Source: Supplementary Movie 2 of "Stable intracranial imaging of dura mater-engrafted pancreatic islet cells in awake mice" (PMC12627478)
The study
The authors place isolated mouse islets on the dura of female C57BL/6J mice, seal a glass cranial window over them, and image the grafts by confocal microscopy in head-fixed mice that are awake in an air-floating cage, or anaesthetised.

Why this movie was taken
It is part of the blood flow measurements, made in the same animal awake and later under isoflurane. This recording is from the awake state. Donor islets for this experiment were non-transgenic, so green is not a calcium signal. Green: FITC-dextran (2,000 kDa) injected into the blood, marking vessels. Red: red blood cells stained with the far-red dye DiD and injected, so only the labelled cells are seen. Grey: backscattered light, which outlines the islet graft. Single confocal plane, one merged panel after a title card. Acquired at 55.5 frames per second (18 ms per frame), displayed at 10; the printed number is the frame number. Scale bar 20 µm.

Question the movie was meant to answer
Where and how do labelled red blood cells move in and around the islet graft in an awake mouse?

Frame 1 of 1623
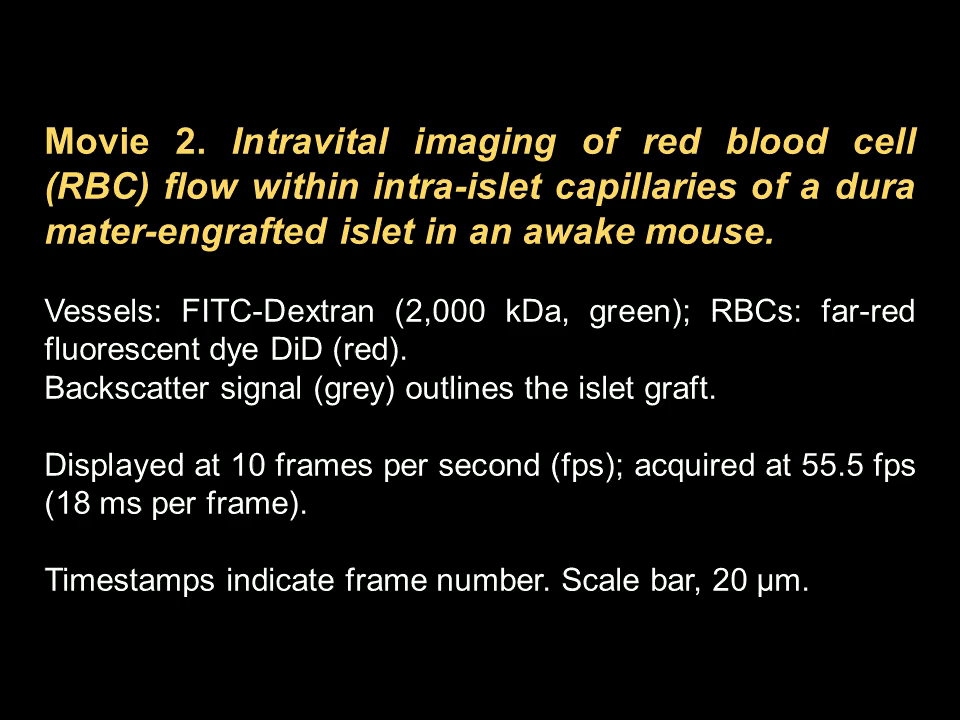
A pancreatic islet is a small endocrine organ of mostly insulin-secreting beta cells, threaded by fenestrated capillaries that bring glucose to the cells and carry hormones away. Isolation cuts an islet off from its arterial supply, so a graft depends on new vessels, built by host and surviving donor endothelium, that join it to the host circulation. Here the host bed is the dura, which has its own vessels outside the blood-brain barrier and so probably offers a favourable source for ingrowth.

The experiment asks whether that connection carries blood, and how. The 2,000 kDa FITC-dextran is too large to leave intact vessels readily, so it marks perfused plasma space. DiD labels only a fraction of the red cells, making each a tracer whose displacement between 18 ms frames gives local speed and direction; unlabelled cells travel unseen. Recording awake matters because isoflurane dilates vessels and lowers blood pressure, which can change the flow through a graft.

This frame is the title card, which names intra-islet capillaries in an awake mouse, so it shows no tissue. Whether the graft is perfused, and whether its flow is steady, fast or intermittent, remains to be seen.

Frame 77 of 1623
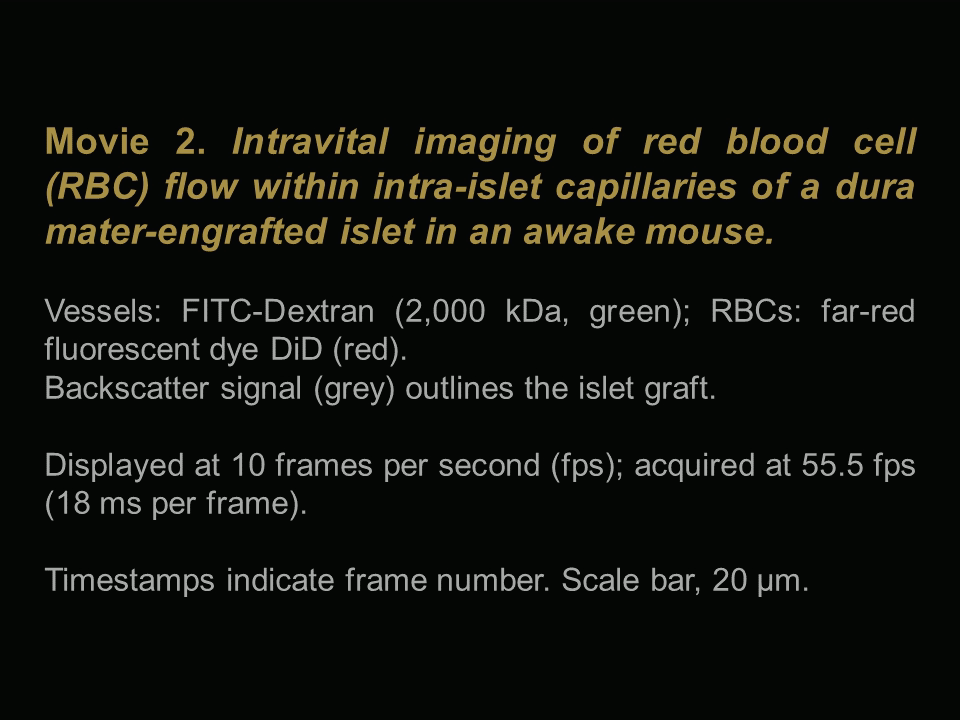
The graft and its blood flow are still out of view: the title card is only beginning to fade, so nothing in this interval reports on the vessels, the red cells or the islet, and the dimming is an editing transition with no physiological meaning.

When the tissue appears, the first thing to establish is whether dextran-filled capillaries run inside the backscattering islet or only around it, since plasma filling shows that a vessel is connected to the circulation but not that red cells pass through it. Labelled cells moving along those same channels would show that. Capillary red cells in other tissues often travel at a few tenths of a millimetre to about a millimetre per second, which would be roughly 5 to 20 µm per 18 ms frame, so individual cells should be trackable in the slower capillaries but may skip or streak in faster vessels.

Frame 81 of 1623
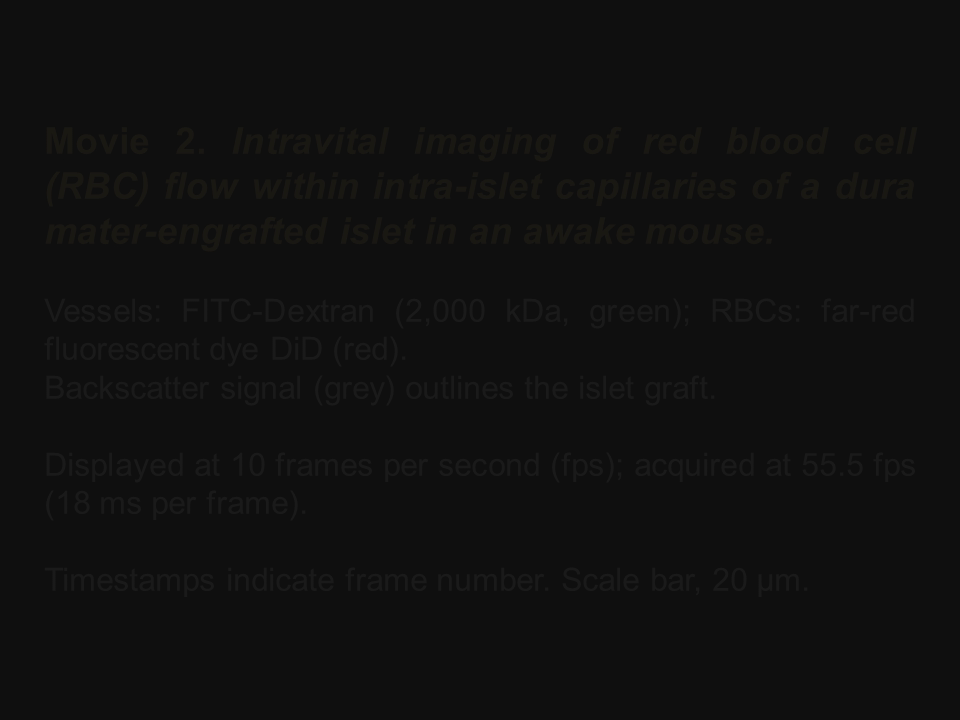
The islet graft and its circulation are still not in view: the title card has almost finished fading and no dextran-filled vessel, labelled red cell or backscattering tissue has appeared, so this interval says nothing about perfusion or flow.

One caution for what follows is that a confocal plane samples only a thin slice of a three-dimensional capillary network. A labelled red cell that vanishes may simply have followed its vessel out of the plane, and a gap between labelled cells may be filled by unlabelled ones, so neither alone would mean that flow has stopped. A labelled cell that stays in place over many 18 ms frames would be stronger evidence of a local stall, although a cell stuck to the vessel wall while plasma and other cells pass it could look the same.

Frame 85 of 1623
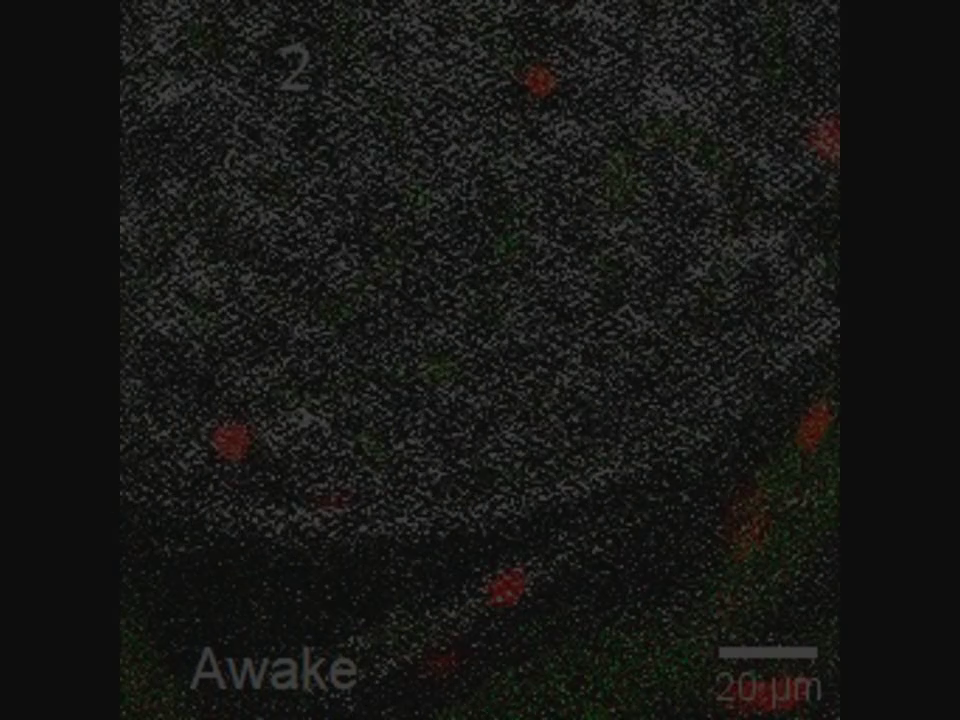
The islet graft is connected to the host circulation: dextran-bearing plasma and DiD-labelled red cells both lie within its backscattering tissue. The curved lower edge marks the graft border, and inside it dextran shows as short, faint segments, including a small arc, as expected when one confocal plane cuts through a winding capillary network. At least two bright labelled cells sit within the graft, one near its lower margin, so red cells as well as plasma have reached its interior.

Beyond a weakly scattering gap, dextran fills a much broader area carrying several labelled cells, probably a dural vein or venule, which could drain the graft or simply pass beside it. Another bright cell lies in the zone between, perhaps in a small peri-islet vessel. Dimmer cells are probably partly out of plane.

The recording's own counter reads only 2, so flow speed and direction cannot be read yet.

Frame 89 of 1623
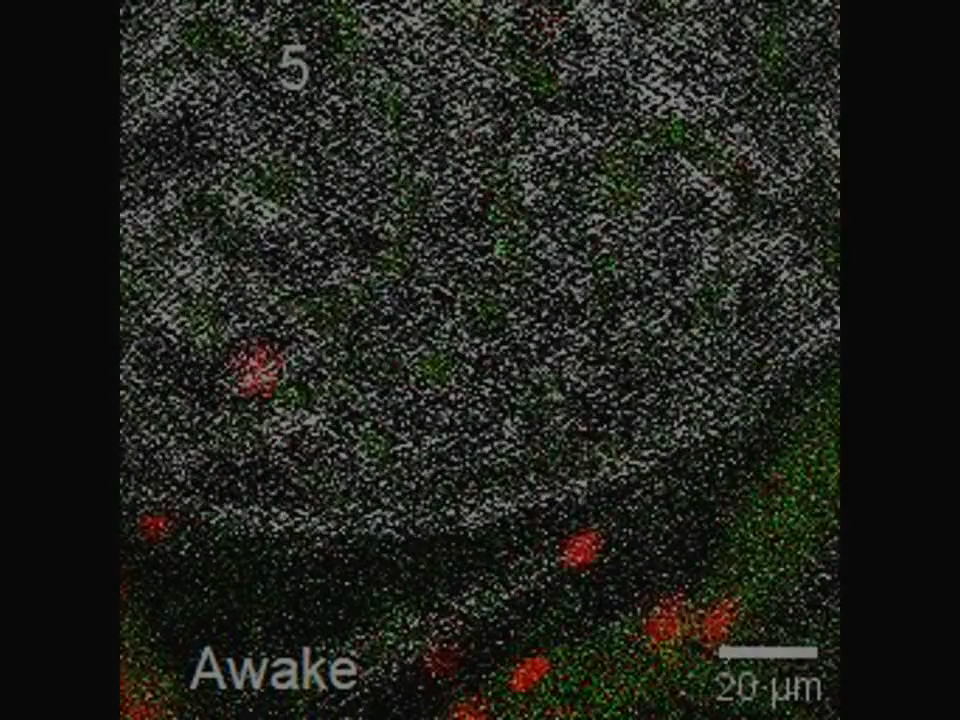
Red cells are travelling through the graft as well as around it: within three recorded frames (about 54 ms) nearly all the labelled cells have changed place, while the dextran-filled segments, including the arc, stay put as fixed capillary lumens. The two bright cells seen inside the islet have left their earlier positions. One labelled cell now lies roughly 15 µm deeper into the graft than the cell near its lower margin did; if it is the same cell, it moved at about 0.3 mm/s, an ordinary capillary speed.

The bright cell between graft and large vessel also appears about 17 µm further along the islet border, supporting a small peri-islet vessel there. In the large vessel the labelled cells are rearranged too much to match individually, so its flow direction remains open.

One dim cell beside the larger vessel occupies nearly its earlier position. It may be stalled or adherent, though a second cell passing the same spot would look alike.

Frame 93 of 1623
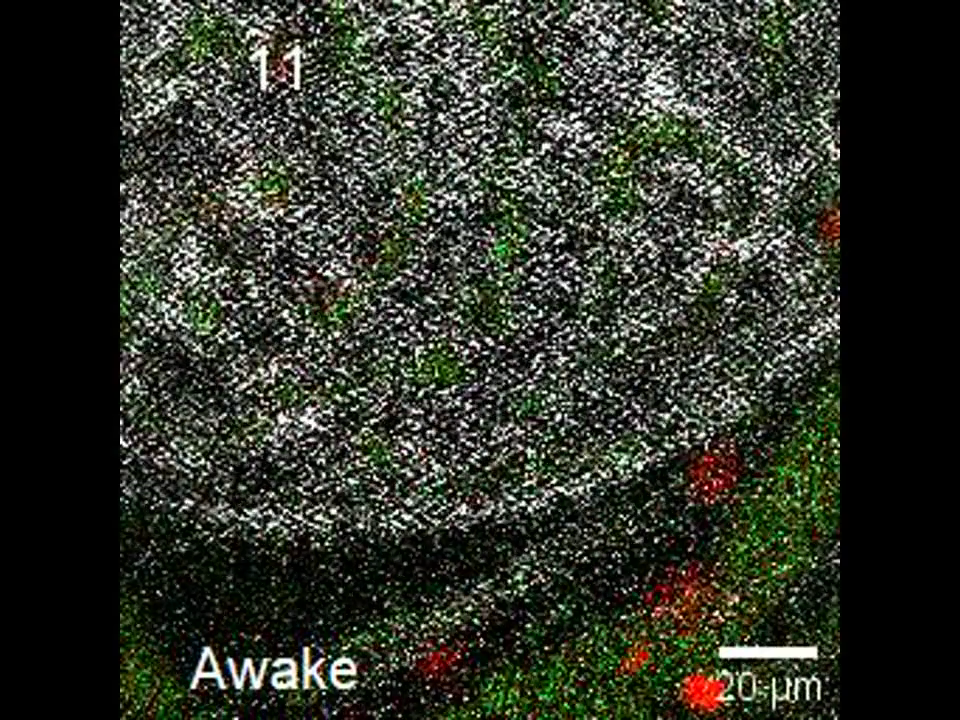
One vessel hugging the graft carries red cells steadily in one direction. The labelled cell in the peri-islet gap advances along the islet border by about 17 µm and then about 14 µm over two successive 54 ms steps, roughly 0.3 mm/s. This matches its earlier step and strengthens the reading of a small peri-islet vessel, although dextran there is faint.

The neighbouring large vessel replaces its labelled cells far faster: the group present at counter 5 has gone by 8, and different cells occupy it by 11. Flow there is probably quicker, but its direction is still unresolved.

Inside the islet, the bright cell fades from its position and only dim labelled cells remain nearby, as expected if it left the plane; another appears at the graft's far side. Dextran segments persist, looking brighter only because the fade-in has ended.

The dim cell beside the large vessel has now held its place in all four sampled frames, about 160 ms, so a stalled or wall-adherent cell is more likely than repeated passers-by.

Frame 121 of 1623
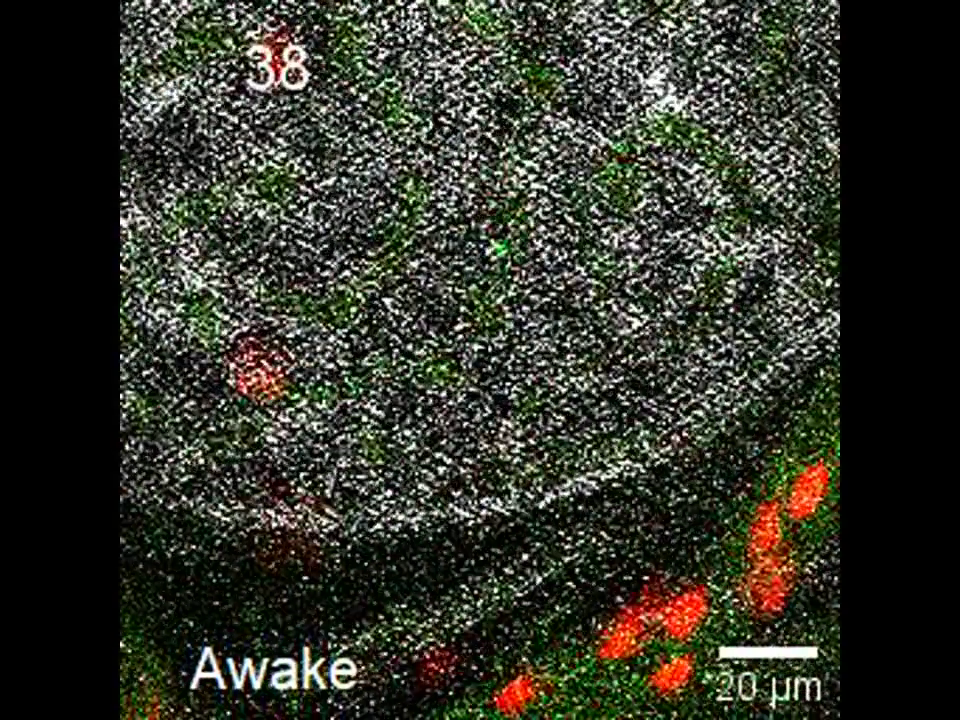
Red cells run through several capillaries of the graft at once, and one can be followed from sample to sample. From counter 14 to 29 a blurred labelled cell drifts along just inside the graft margin at roughly 0.1–0.15 mm/s. It then turns sharp, lying about 22 µm further on at 32 and another 23 µm on at 35, about 0.4 mm/s along a capillary that runs toward the graft's side margin. This is most simply one cell rising out of a tilted segment into the focal plane, so its early drift probably understates its true speed.

Labelled cells also appear in other parts of the islet, including one in the left limb of the dextran-filled arc at 23, so that capillary carries cells as well as plasma. Arrivals are irregular, as expected where capillaries branch and share flow unevenly and only some cells carry dye.

The large vessel goes from one to three labelled cells to a cluster of at least six at 38, which may be chance grouping; its flow direction stays unresolved.

The dim cell beside it has now held its place across all sampled frames for about 650 ms, strengthening the case for a stalled or adherent cell.

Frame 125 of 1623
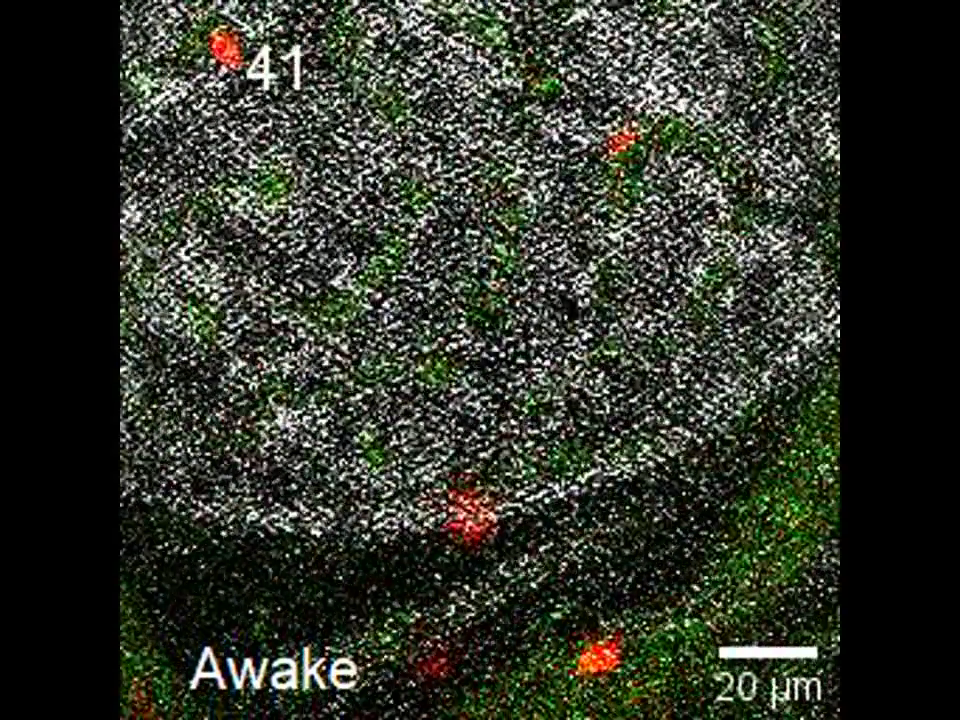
The large vessel beside the graft moves its red cells much faster than the islet capillaries do. Of at least six labelled cells spread along it at counter 38, all but one are gone or replaced 54 ms later, while dextran still fills the lumen. Clearing that stretch takes several tens of micrometres of travel, probably on the order of 1 mm/s, although some cells may have left the plane. The bunch was therefore a passing group and not a jam. Direction remains open, since the one remaining cell could have come from either end.

Inside the islet, a labelled cell now sits in the limb of the dextran-filled arc, where one appeared at counter 23, so that capillary probably carries red cells repeatedly. Another near the graft's far side may be the dim one seen before, about 11 µm on (0.2 mm/s). A blurred cell now lies at the graft border, its origin uncertain.

The dim cell beside the large vessel stays put, now for about 700 ms, even as neighbours sweep past.

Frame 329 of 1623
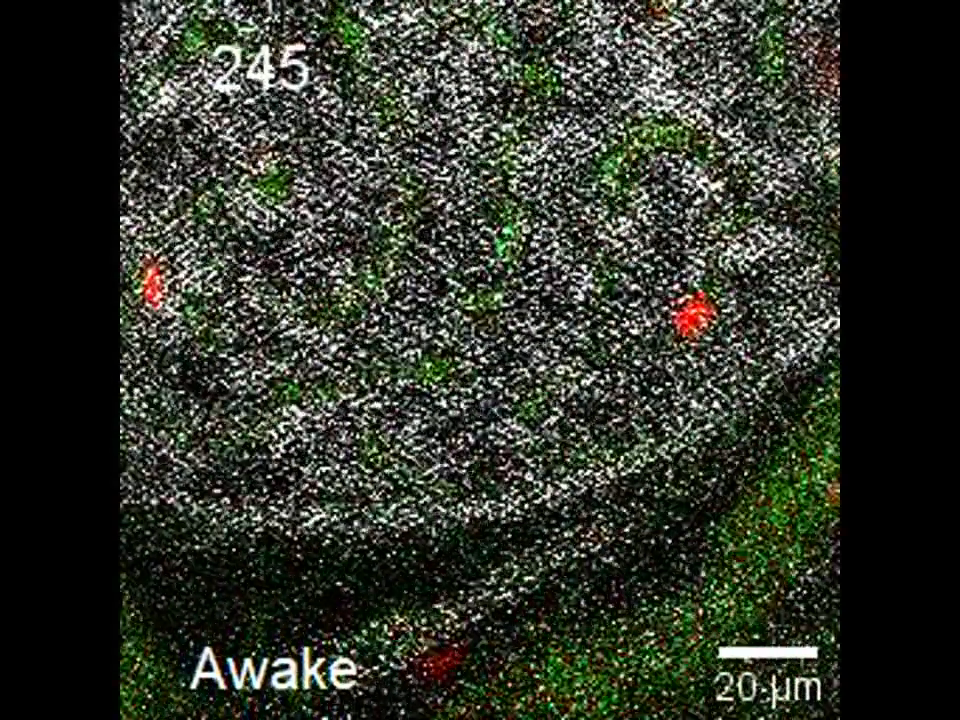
The graft stays perfused for another 3.7 s, and neighbouring capillaries carry red cells in opposite directions. Labelled cells in the capillary along the graft's lower border run away from the side margin at about 0.6–1.1 mm/s. Those in the peri-islet gap just outside it run the other way at 0.3–0.4 mm/s, as does a capillary deeper in the islet. Opposed flow this close together suggests separate inflow and outflow routes, not one front of blood crossing the graft.

The arc's direction also shows: a labelled cell at the lower end of its left limb at counters 212–215 is at the crown by 218, about 24 µm in 54 ms, or 0.45 mm/s.

On the graft's far side, elongated labelled cells occupy nearly the same place at 212 and 245, but the spot is empty in most samples between them. The first has moved inward by 215, so these are separate passages along one capillary and not a pause.

The large vessel goes from clustered labelled cells at 77 to almost none at 245 while plasma still fills it, which fits uneven tracer arrival, not stopped flow.

The dim cell beside it has now stayed about 4.4 s, making repeated passers-by very unlikely. It may be wall-adherent, or DiD-bearing debris taken up by a dural macrophage.

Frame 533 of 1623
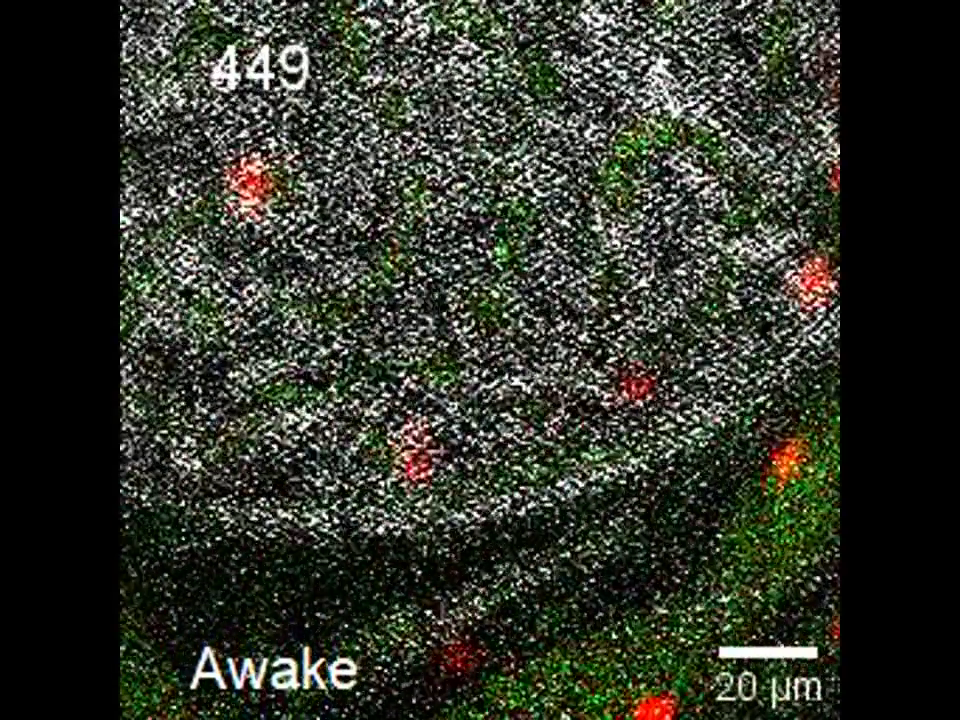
The graft's capillaries keep carrying red cells for a further 3.7 s, and separate cells repeat the same course along fixed dextran-filled lumens. The capillary on the side of the islet nearest the large vessel shows this most clearly: one labelled cell moves about 21 µm toward the side margin between counters 380 and 383, and another makes almost the same step between 413 and 416, both near 0.4 mm/s. The place is empty between them, so this is repeated passage and not a hold-up.

Two labelled cells lie about 18 µm apart in the central dextran segment at 347, and cells there move away from the graft's lower border at about 0.2–0.45 mm/s. On the far side, a cell emerging at a capillary bend at 380 runs outward through 383 and has almost left the field by 386. Another is at the bend at 446 and 449. A labelled cell also lies in the limb of the arc at 314. Steady courses with scattered arrivals are what sparse labelling and uneven sharing at branches would give.

In the large vessel, labelled cells still come in changing groups, direction unresolved. The dim object beside it has shifted only a few micrometres over about 8 s, still consistent with an adherent cell or a DiD-bearing macrophage.

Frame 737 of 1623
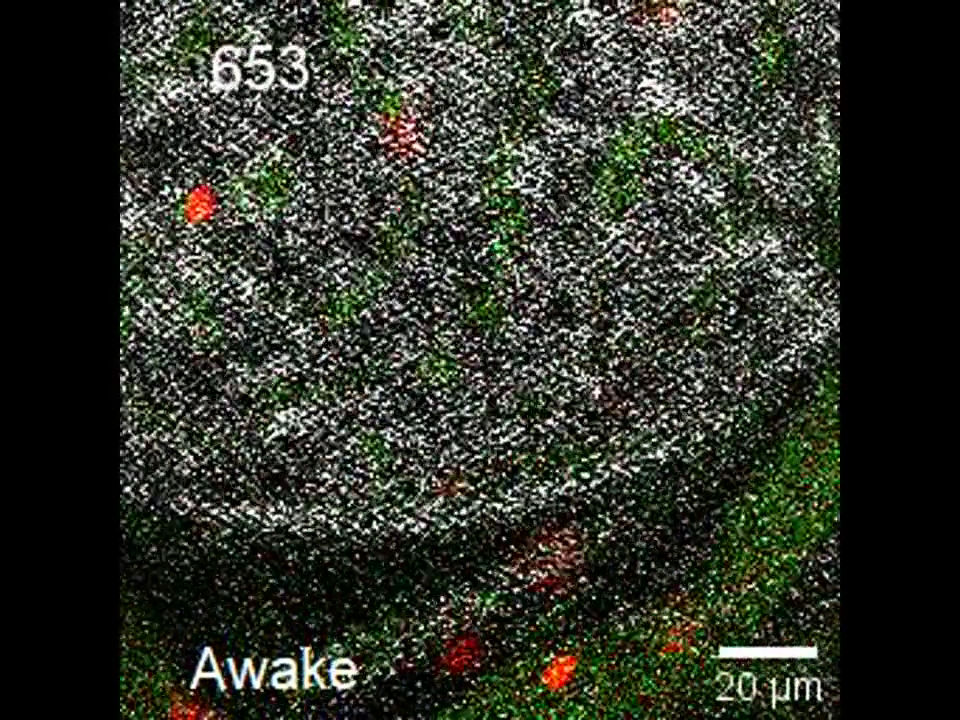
A red cell stalls inside the graft while its neighbours keep flowing. A labelled cell reaches the bend at the end of a capillary on the islet's far side by counter 554 and stays within about 2 µm of that place until 647, roughly 1.7 s, before lying about 17 µm further along at 653. It is there in every sample, so this is one stationary cell and not successive passers-by. No other labelled cell passes along that capillary meanwhile, as expected if it blocks the lumen, though labelling is sparse.

The hold-up is local: labelled cells still run along the lower border at about 0.8 mm/s and through other islet capillaries. A tight bend, adhesion to endothelium or an unlabelled leukocyte ahead of it could each cause it. Brief stalls also occur in single cortical capillaries of awake mice, where they lower local oxygen [PMC12340613].

In the arc, a labelled cell moves from the lower limb to the crown between 548 and 551, about 0.4 mm/s, with another then at the foot of the limb; both are gone by 587.

The large vessel is almost free of labelled cells at 485, then carries several from 518 onward, while the peri-islet gap holds a blurred cell at 653. The dim object beside the large vessel has persisted for nearly 12 s.

